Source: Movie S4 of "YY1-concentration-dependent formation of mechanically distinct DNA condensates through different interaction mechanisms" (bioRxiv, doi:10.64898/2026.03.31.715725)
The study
The authors use purified human YY1 and long λ-phage DNA (about 48.5 kb) in a cell-free single-molecule DNA curtain assay. DNA molecules are tethered by one end to a lipid bilayer in a flowcell and imaged by total internal reflection fluorescence microscopy. They test how YY1 concentration and YY1 domains affect the assemblies formed with DNA.

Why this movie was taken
It is one of two movies (S3 and S4) cited for the behaviour of YY1 and DNA inside assemblies of several DNA molecules, formed at 100 nM YY1. Green is DNA (YOYO-1 dye); magenta is YY1 labelled with quantum dots, sparsely, so not all YY1 is visible. Overlap looks pale or white. The single panel is a close-up; the black square probably marks a fixed region used for measuring intensity, but no legend confirms this. The printed clock runs from 0 to 178 s over 90 frames, about 2 s apart. No scale bar is visible.

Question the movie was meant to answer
How do the DNA and YY1 signals behave over time within an assembly, and do the two behave alike?

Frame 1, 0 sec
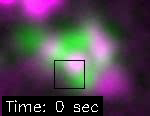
YY1 is a human transcription factor that grips DNA through four C-terminal zinc fingers; most of its N-terminal part is disordered. YY1–YY1 contacts have been mapped mainly to a short central stretch (residues 201–226) and to the zinc fingers [PMC8996997], and YY1 also forms mixed oligomers in solution [PMC10611921]. In cells it has been proposed to bring enhancers and promoters together, although removing it for three hours barely changed those contacts in mouse stem cells [PMC9729117]. Here only purified YY1 and λ DNA are present, so any assembly must come from YY1 binding DNA, YY1 binding YY1, and the flexibility of the DNA, with no ATP-driven motor. Each DNA is held to the bilayer at one end, leaving the rest free to be folded or bridged to its neighbours.

At the start, the assembly already exists and is uneven inside. YOYO-1 reports a dense DNA mass with a fainter extension through the boxed region and a weaker, separate-looking clump to one side. Labelled YY1 sits as discrete foci around the main mass, three overlapping DNA signal at its flanks, including one inside the box; other YY1 foci lie beside it with little detectable DNA. DNA-rich areas without YY1 signal may still hold unlabelled protein, and these blurred spots are probably near the optical limit. The coming frames test whether DNA and YY1 stay put, move or exchange, and whether they do so together.

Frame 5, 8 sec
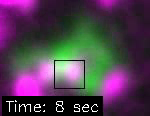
The DNA in the assembly is rearranging within seconds, and some of its bound YY1 moves with it. The compact DNA mass loosens into a dimmer arch, and its densest part slides down into the boxed region. The YY1 focus in the box and the one on the neighbouring flank persist and shift the same way, while the outer YY1 focus at the far foot of the arch stays roughly in place, so drift of the whole field is unlikely. The simplest reading is that these YY1 molecules ride on flexible DNA strands moved by thermal motion, and perhaps by residual flow.

YY1 also changes independently. The focus on the opposite flank largely fades by 4–6 s although DNA remains there, which could mean release, quantum-dot blinking or movement out of the evanescent field. A bright YY1 focus appears at 8 s beside the assembly with little DNA, probably arriving from solution. The separate DNA clump is not lost: its DNA swings toward the flank and spreads into a loose outer arm joined to the core, with about the same DNA signal on that side as before.

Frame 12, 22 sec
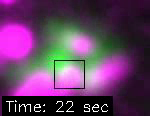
The DNA keeps its overall scaffold while labelled YY1 in and around it changes faster. The outer arm and the core at the upper edge of the box persist through 22 s, and the far leg dims only slightly in the last step. The boxed YY1 signal stretches out along the inner side of the arch at 12 s, is back in the box by 16 s, weakens by 20 s and broadens at 22 s as it merges with the large neighbouring YY1 signal. The densest DNA also edges just above the box at 12–14 s and returns by 16 s, so YY1 may partly ride on a moving strand. YY1 travels farther than that small shift, however, so a mobile loop, sliding or exchange between molecules could contribute.

YY1 between the arms goes from faint at 16–20 s to bright at 22 s, and YY1 at the far foot dims by 12 s, then brightens again at 22 s. With DNA not brightening in parallel, the whole assembly moving toward the surface is unlikely; rebinding, local strand motion or quantum-dot blinking remain possible. A very bright YY1 cluster also approaches, with little DNA of its own.

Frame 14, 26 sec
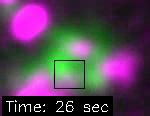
The DNA scaffold holds while labelled YY1 redistributes across it within about 2 s, so the two are behaving differently here. At 24 s YY1 signal in the box falls by about 40%, leaving little over its core, yet DNA stays dense there. In the same step, YY1 brightens over the DNA of the far leg, just outside the box. By 26 s that YY1 has gone too, leaving the leg's DNA clearly visible, and only weak YY1 returns to the box's lower edge. One YY1 population could have hopped between neighbouring DNA segments, but separate release and binding, strand motion or quantum-dot blinking would look similar.

The crown of the arch thins by about a tenth at 24 s and partly recovers at 26 s, a small strand fluctuation compared with the YY1 changes. YY1 between the arms weakens, while the large flank population persists. The very bright YY1 cluster comes up against the arch at 24 s, then moves along and away without visibly pulling DNA, suggesting no stable capture.

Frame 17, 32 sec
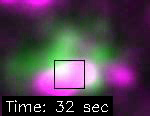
Labelled YY1 refills the DNA-dense site it had nearly left, and this time it stays for three successive frames. At 28 s YY1 spreads into the box from the flank side and overlaps the dense DNA at its upper edge. By 30–32 s it forms a continuous band from that flank, through the box, to the far leg. The flank population splits at 28 s, its outer part fading by 30 s while the inner part joins the band, so YY1 already nearby probably supplied some of the gain. Binding from solution, movement of YY1-carrying strands or recovery of blinking quantum dots could also contribute.

DNA does not follow the same course. From 26 to 32 s YY1 signal in the box more than doubles while its DNA signal stays within about a tenth. The dense region stays at the upper box, the crown thins only a little, and a gap opens between crown and far leg as loose strands shift. YY1 between the arms fades meanwhile. A lasting DNA core with changing YY1 occupancy fits best. The very bright cluster leaves, supporting the earlier reading of no stable capture.

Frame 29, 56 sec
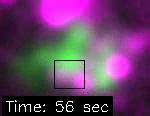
Labelled YY1 occupies the DNA core for more than 20 s, then partly drains from it while the DNA stays, so the two behave differently again. YY1 leaves the far leg by 36 s but remains in the box and neighbouring flank, expanding to fill the box at 44 s. It then moves about within the core: the flank side empties by 52 s, YY1 spreads back across the lower box at 54 s, and by 56 s the box signal is about 30% below its peak, with a weak lower band and a focus at the edge facing the far leg. Dense DNA persists at the box's upper edge, and the far leg remains too. A pool of several YY1 molecules that redistributes and partly releases fits better than one blinking quantum dot. In mouse stem cells YY1 stays on chromatin for about 13 s, with a minority staying 40–60 s [PMC9729117], so an occupancy this long need not be one unbroken binding event.

Very bright YY1 clusters pass the arch again. One reaches the crown at 44 s, and a YY1 focus overlaps DNA there at 48 s, stays weakly visible to 54 s and is gone by 56 s. This may be brief transfer from cluster to DNA, so "no stable capture" still holds, but transient contact is plausible. The far-foot YY1 persists, ending closer to the leg's DNA.

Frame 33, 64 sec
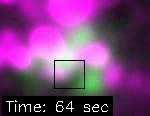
Labelled YY1 floods much of the assembly while the DNA scaffold beneath remains recognisable. The box's YY1, only partly reduced at 56 s, strengthens in the lower box from 58 to 62 s, then withdraws by 64 s to the side facing the outer arm, leaving the far side with faint DNA. Over the far leg, a new YY1 population appears at 58 s, joins the far-foot YY1 and spreads toward the core.

A very bright YY1 cluster extends to the arch at 60 s. YY1 covers the crown at 62 s, then by 64 s clears from it and overlaps the outer arm and dense core, where a second cluster also arrives. The crown's DNA signal stays steady throughout, so the arriving YY1 did not displace it. These clusters may exchange YY1 with the DNA through YY1–YY1 or DNA contacts, which would make the contact more than passing; still, clusters drifting over the assembly would produce the same overlap.

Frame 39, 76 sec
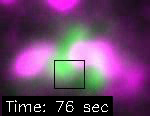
Labelled YY1 empties from the DNA core again and builds up on the neighbouring far leg, so occupancy differs between adjacent parts of one assembly. YY1 lingers at the box's flank side until 68 s and falls to its lowest level so far by 70 s, while DNA in the upper box brightens by about a fifth, so the two change in opposite directions. In that same step, a small YY1 focus above the far leg expands. It overlaps DNA there and persists through 76 s, spreading toward the core's upper edge and the far foot. YY1 may have moved between strands, but fresh binding, possibly from the bright cluster at the far foot at 66 s, is equally plausible.

The large clusters retreat from the core by 68 s and the DNA arch is continuous both under and after them, so their contact did not visibly strip or break it. One cluster touches the outer arm at 72 s, pulls back, then lies stretched against the core at 76 s, strengthening the case for repeated weak contact. The DNA meanwhile shifts from a broad arch to a narrower crown, showing that its strands remain flexible around a lasting core.

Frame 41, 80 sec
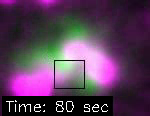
Labelled YY1 holds on the far leg while other YY1 at the edges turns over, so its residence differs from place to place in one assembly. The YY1 on the far leg tightens into a band running to the core's upper edge and still overlaps DNA at 80 s. The weaker far-foot YY1 beyond it fades by then, through release, merging with the band or blinking.

The DNA changes less. The outer arm's DNA was already there at 76 s under the bright cluster and keeps nearly the same signal after the cluster leaves by 78 s, so the cluster neither drew it out nor carried it off. The DNA in the box dims only slightly at 78–80 s.

YY1 returns to the box's flank-side lower part at 78 s, doubling the signal there, and is weaker at 80 s when a large cluster below the arm reaches toward it. The gain came before the cluster reached the box, so binding from solution or movement from nearby DNA fits at least as well as transfer from a cluster.

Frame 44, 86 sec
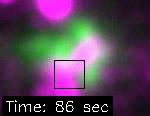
YY1 signal returns to the boxed core, much of it probably a visiting YY1 cluster, while the far-leg band breaks up. By 82 s that band has split into a focus at the core's upper edge and a shrinking one at the far foot, with the leg's DNA visible between them. The far-foot YY1 is gone by 86 s, so the hold on the leg was temporary. The upper YY1 lies over the upper leg by 84 s and stretches diagonally there by 86 s, perhaps carried by a shifting strand.

YY1 strengthens at the core's flank side at 84 s, while the cluster is still beside the box. By 86 s the cluster has left that position and YY1 fills most of the box, continuous with a large signal below. The cluster itself probably moved in, so much of this gain need not be DNA-bound YY1, especially lower down where little DNA shows. Meanwhile the DNA goes the other way: box DNA falls by about a quarter from 82 to 86 s while the crown brightens and the densest DNA shifts just above the box, with the outer arm little changed in strength.

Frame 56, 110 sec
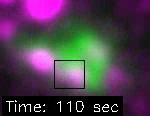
Labelled YY1 cycles through the core again while the DNA itself draws away from it and then returns, so the two signals run partly opposite. By 90 s the cluster lies beside the box and the core has lost most of its YY1, yet DNA remains there. This supports the reading that much of the 86 s gain was the cluster itself rather than DNA-bound YY1.

The upper-leg YY1 dims at 90 s, then is a compact focus from 92 to 106 s before fading to a trace by 108–110 s. At 100 s a band of YY1 runs from a large cluster beyond the outer arm toward the box, and at 102 s YY1 fills much of the core; it dips, condenses at 106 s and shrinks to a small focus by 110 s. That band makes supply from the cluster plausible, alongside binding from solution or nearby DNA.

Just as YY1 arrives at 102–104 s, DNA in the box and lower far leg falls by roughly 30% from 90 s while the crown stays strong, and both regain DNA by 110 s. Strands probably lifted or slid toward the crown and came back. The outer arm's DNA strengthens by 94–96 s and then weakens, and a bright YY1 focus lies at its edge by 110 s.

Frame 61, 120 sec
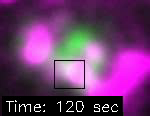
Labelled YY1 reloads the core and then the upper far leg, two sites it had nearly left, while the DNA crown stays in place. YY1 fills most of the box by 112 s with no very large cluster over it, so binding from solution or from nearby DNA fits better than a passing cluster, although recovery of blinking quantum dots could add to the gain. From 114 to 116 s YY1 reaches up from the core along the inner side of the leg. By 118 s this bridge resolves into two populations, one in the core and a compact focus on the upper leg. YY1 may have spread between adjoining strands, but a shifting strand carrying YY1, or separate binding at each end, would look similar. The upper leg was also occupied at 92–106 s, so it may be a recurrent binding site or a place where strands often cross.

The YY1 signal at the outer arm enlarges while the arm's DNA persists beneath it, only slightly weaker. At 120 s a huge cluster reaches the leg's lower end and merges with the core's YY1 edge; the leg's DNA keeps its strength through that contact, so the cluster did not strip it.

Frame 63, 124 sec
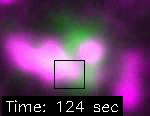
Labelled YY1 largely empties from the core and refills it within 4 s, the refill coming from the outer-arm side, while the upper-leg YY1 stays and grows. By 122 s the huge cluster has pulled away from the leg and most of the core's YY1 has gone. DNA remains in the core and down the leg, nearly unchanged, so neither the cluster's contact nor its departure visibly stripped it. The upper-leg YY1 brightens in the same step, so some core YY1 may have moved there, though some may have left with the cluster or simply been released.

The outer-arm YY1 enlarges toward the crown at 122 s, then by 124 s stretches into two lobes and runs continuously into the core. YY1 already on the arm probably supplied this gain, perhaps carried by a flexible strand or joined by another cluster, since its extent alone does not prove DNA binding. The crown's DNA persists but extends faintly outward, consistent with loose strands shifting.

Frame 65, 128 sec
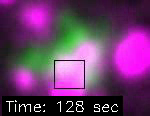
Labelled YY1 clears from the outer arm while staying on the core, and the arm's DNA outlasts it. By 126 s the bridge between arm and core has broken: YY1 remains at the arm's outer end, while core YY1 joins the upper-leg YY1 in a continuous band. By 128 s the arm's DNA lies free of it, flanked by two YY1 foci with little DNA. Its DNA signal hardly changes as the YY1 over it falls by roughly half from 124 s, so arrival and departure of this YY1 did not visibly alter the DNA. The arm's YY1 may have split into these foci as it released, but fresh arrivals would look the same.

YY1 then fills the core, but its lower part is continuous with a cluster that arrived from below at 126 s, so only the upper part, which overlaps dense DNA, is good evidence of bound YY1. Upper-leg YY1 shrinks and shifts toward the core, possibly feeding it or riding a moving strand. The crown's DNA persists and stretches outward.

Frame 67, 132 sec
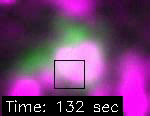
Labelled YY1 consolidates on the assembly's DNA-dense part: core and far leg now share one broad YY1 population. By 130 s YY1 has spread from the upper leg down over leg DNA that was bare at 128 s. The large cluster beyond the leg stays separated by a gap, so YY1 already on the core or upper leg, or binding from solution, probably supplied this gain, though shifting strands could also have brought YY1 and DNA together.

By 132 s YY1 has drained from the box's lower part, leaving faint DNA as the cluster below disappears. YY1 remains over the upper core and leg, overlapping DNA. This supports the earlier view that the lower signal was largely the cluster, while the upper signal was bound YY1.

The crown's DNA draws in as its outward extension fades, probably through strand motion, and the arm's DNA persists. YY1 at the arm's lower edge enlarges, perhaps as another cluster arrives, and briefly connects more strongly with the core at 130 s.

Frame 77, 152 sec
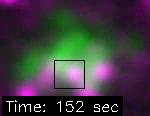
Labelled YY1 drains from the core and far leg in steps, while their DNA persists and by 146 s stands out as a continuous mass. YY1 still covers both at 136 s, but has largely left the leg by 138 s, remains in the core to 142–144 s, and has mostly gone from it by 146 s. This staggered loss from adjacent DNA favours local release or redistribution of YY1 over breakup of the assembly, although moving strands could contribute.

The far leg then gives the clearest hint yet of YY1 handover. A large cluster lies against a YY1 focus at the leg's outer edge at 142 s. That focus is separate at 144–146 s and grows over leg DNA at 148 s, reaching from the box edge toward the cluster. At 150 s, after the cluster has gone, the leg YY1 falls by about a third just as YY1 in the box rises by half, mostly on the side facing the leg; by 152 s a small focus remains in each. YY1 may have passed from cluster to leg to core, so "no stable capture" applies to whole clusters, not necessarily to their YY1. Separate release and binding at the two sites, or strand motion, would look the same.

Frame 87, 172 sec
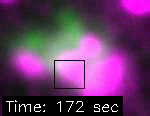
Labelled YY1 holds the core for several seconds, drains, then reloads it from both sides as a large cluster docks at the far leg. By 156 s YY1 fills much of the box and forms a continuous band up to a focus on the upper leg. It stays in the core to 160 s, when bright YY1 reaches the leg's outer side, and drops by 162 s, leaving the core's DNA. At 164 s YY1 enters the box from the leg and also from a population on the outer-arm side; it shrinks to the corner near the leg at 166 s, then spreads across most of the core by 168 s and lasts to 172 s. Its inner part overlaps DNA while its outer part shows little, so a DNA-poor cluster may feed DNA-bound YY1 nearby, but the outer-arm population is another possible source, and cluster overlap or a shifting strand would look alike.

YY1 on the upper leg stays strong from 156 s onward and is a distinct focus again at 172 s, so this part of the leg is often occupied. DNA goes the other way in the box, falling by nearly a fifth from 162 to 172 s as YY1 rises by half. DNA above the core and along the leg also dims modestly but stays visible; strands may have shifted or lifted.

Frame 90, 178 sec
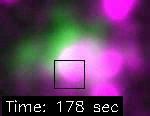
Labelled YY1 stays on the DNA-dense upper core as the neighbouring cluster backs away, then expands over core and far leg together. By 174 s a gap opens between cluster and core where leg DNA remains, a little dimmer than at 172 s, so the docked cluster had not removed it. The box's lower part loses its YY1 in the same step while the upper core and upper leg keep theirs. Much of the outer and lower signal at 172 s was therefore probably the cluster, and the remainder DNA-bound YY1.

The upper-leg focus shrinks by 176 s, then merges with core YY1 at 178 s into one broad population that overlaps DNA and touches the cluster again. Renewed transfer is plausible, but so are binding from solution and strand motion. Outer-arm YY1 fades by 176 s, yet its DNA persists.

DNA above the core brightens again, so its dimming at 172 s was reversible. The movie thus ends with a flexible but lasting DNA scaffold whose labelled YY1 repeatedly leaves and returns; blinking may contribute to individual changes.

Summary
Purified YY1 binds and probably bridges several flexible, end-tethered λ DNAs, without any motor. The resulting assembly already exists at 0 s, and labelled YY1 moves through it faster than the DNA scaffold changes. The DNA loosens into an arch with an outer arm by 8 s, narrows to a crown by 76 s, draws partly out of the box and lower far leg at 102–104 s, and keeps shifting, as expected for strands in thermal motion and perhaps residual flow. Its overall pattern nevertheless survives to 178 s, and its total signal falls by less than a tenth.

Labelled YY1 repeatedly leaves and reloads the core: it is low at 24–26, 70–76, 90–92, 122, 146–148 and 162 s, with refills between. The longest occupancy runs from 28 s past 50 s and drains only partly at 56 s. The neighbouring far leg gains and loses YY1 on a partly separate schedule. DNA-poor YY1 clusters touch the assembly and retreat while the DNA beneath them keeps its signal or dims only modestly. Some refills probably come from these clusters, others from nearby DNA or solution. Strand motion and quantum-dot blinking could mimic individual changes.

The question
The movie answers largely: both signals fluctuate, but they do not behave alike. The DNA pattern in and around the assembly stays strongly correlated over 40 s (about 0.84), while the YY1 pattern falls to about 0.75 within 2 s and 0.28 by 40 s. In the box the two intensities are almost uncorrelated (about 0.1). When box YY1 changes sharply, typically by a third between frames, DNA changes by about 7% and is as likely to fall as to rise. Clear cases are DNA staying when YY1 drops (24, 70, 122 and 146 s), YY1 more than doubling at 26–32 s without a DNA gain, and YY1 rising while box DNA falls (86, 102 and 162–172 s). They are not wholly independent, since YY1 moved with the DNA at 2–8 s. The companion movie S3 shows the same contrast in a second assembly: boxed YY1 varies widely while its DNA stays steadier.

Exchange is the likely explanation but is not proven. In cells, too, YY1 stays on chromatin for seconds to about a minute [PMC9729117]. Labelling is sparse, the YY1 display is often saturated, clusters enter the box (86, 128 s), and strands move in and out of it.

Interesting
1. DNA-poor YY1 clusters may hand YY1 to DNA. A focus grows on the far leg beside a cluster at 148 s, then shrinks as the core gains YY1 at 150 s. Purified YY1 forms oligomers whose size falls when DNA is added [PMC10611921], which would allow such transfer. Confidence is low to moderate, because overlap looks similar and quantum dots may themselves aggregate. Test with dye-labelled YY1, quantum-dot-only controls and YY1 lacking the residues 201–226 self-contact region [PMC8996997].

2. The upper far leg often holds YY1: for most of 58–88, 92–106, 116–136 and 156–178 s, with gaps between. It could be a motif-rich stretch or a strand crossing, and passing clusters add to it. Confidence is moderate for frequent occupancy and low for cause. Test with DNA carrying mapped or mutated YY1 sites and zinc-finger mutants.

3. The DNA stays gathered when little labelled YY1 is visible in the core (70, 146 and 162 s). Unlabelled YY1 may hold it while individual molecules exchange, or the strands may be entangled or simply neighbouring. Confidence is high for persistence and low for mechanism. Test with denser labelling, washout of free YY1 and competitor DNA.

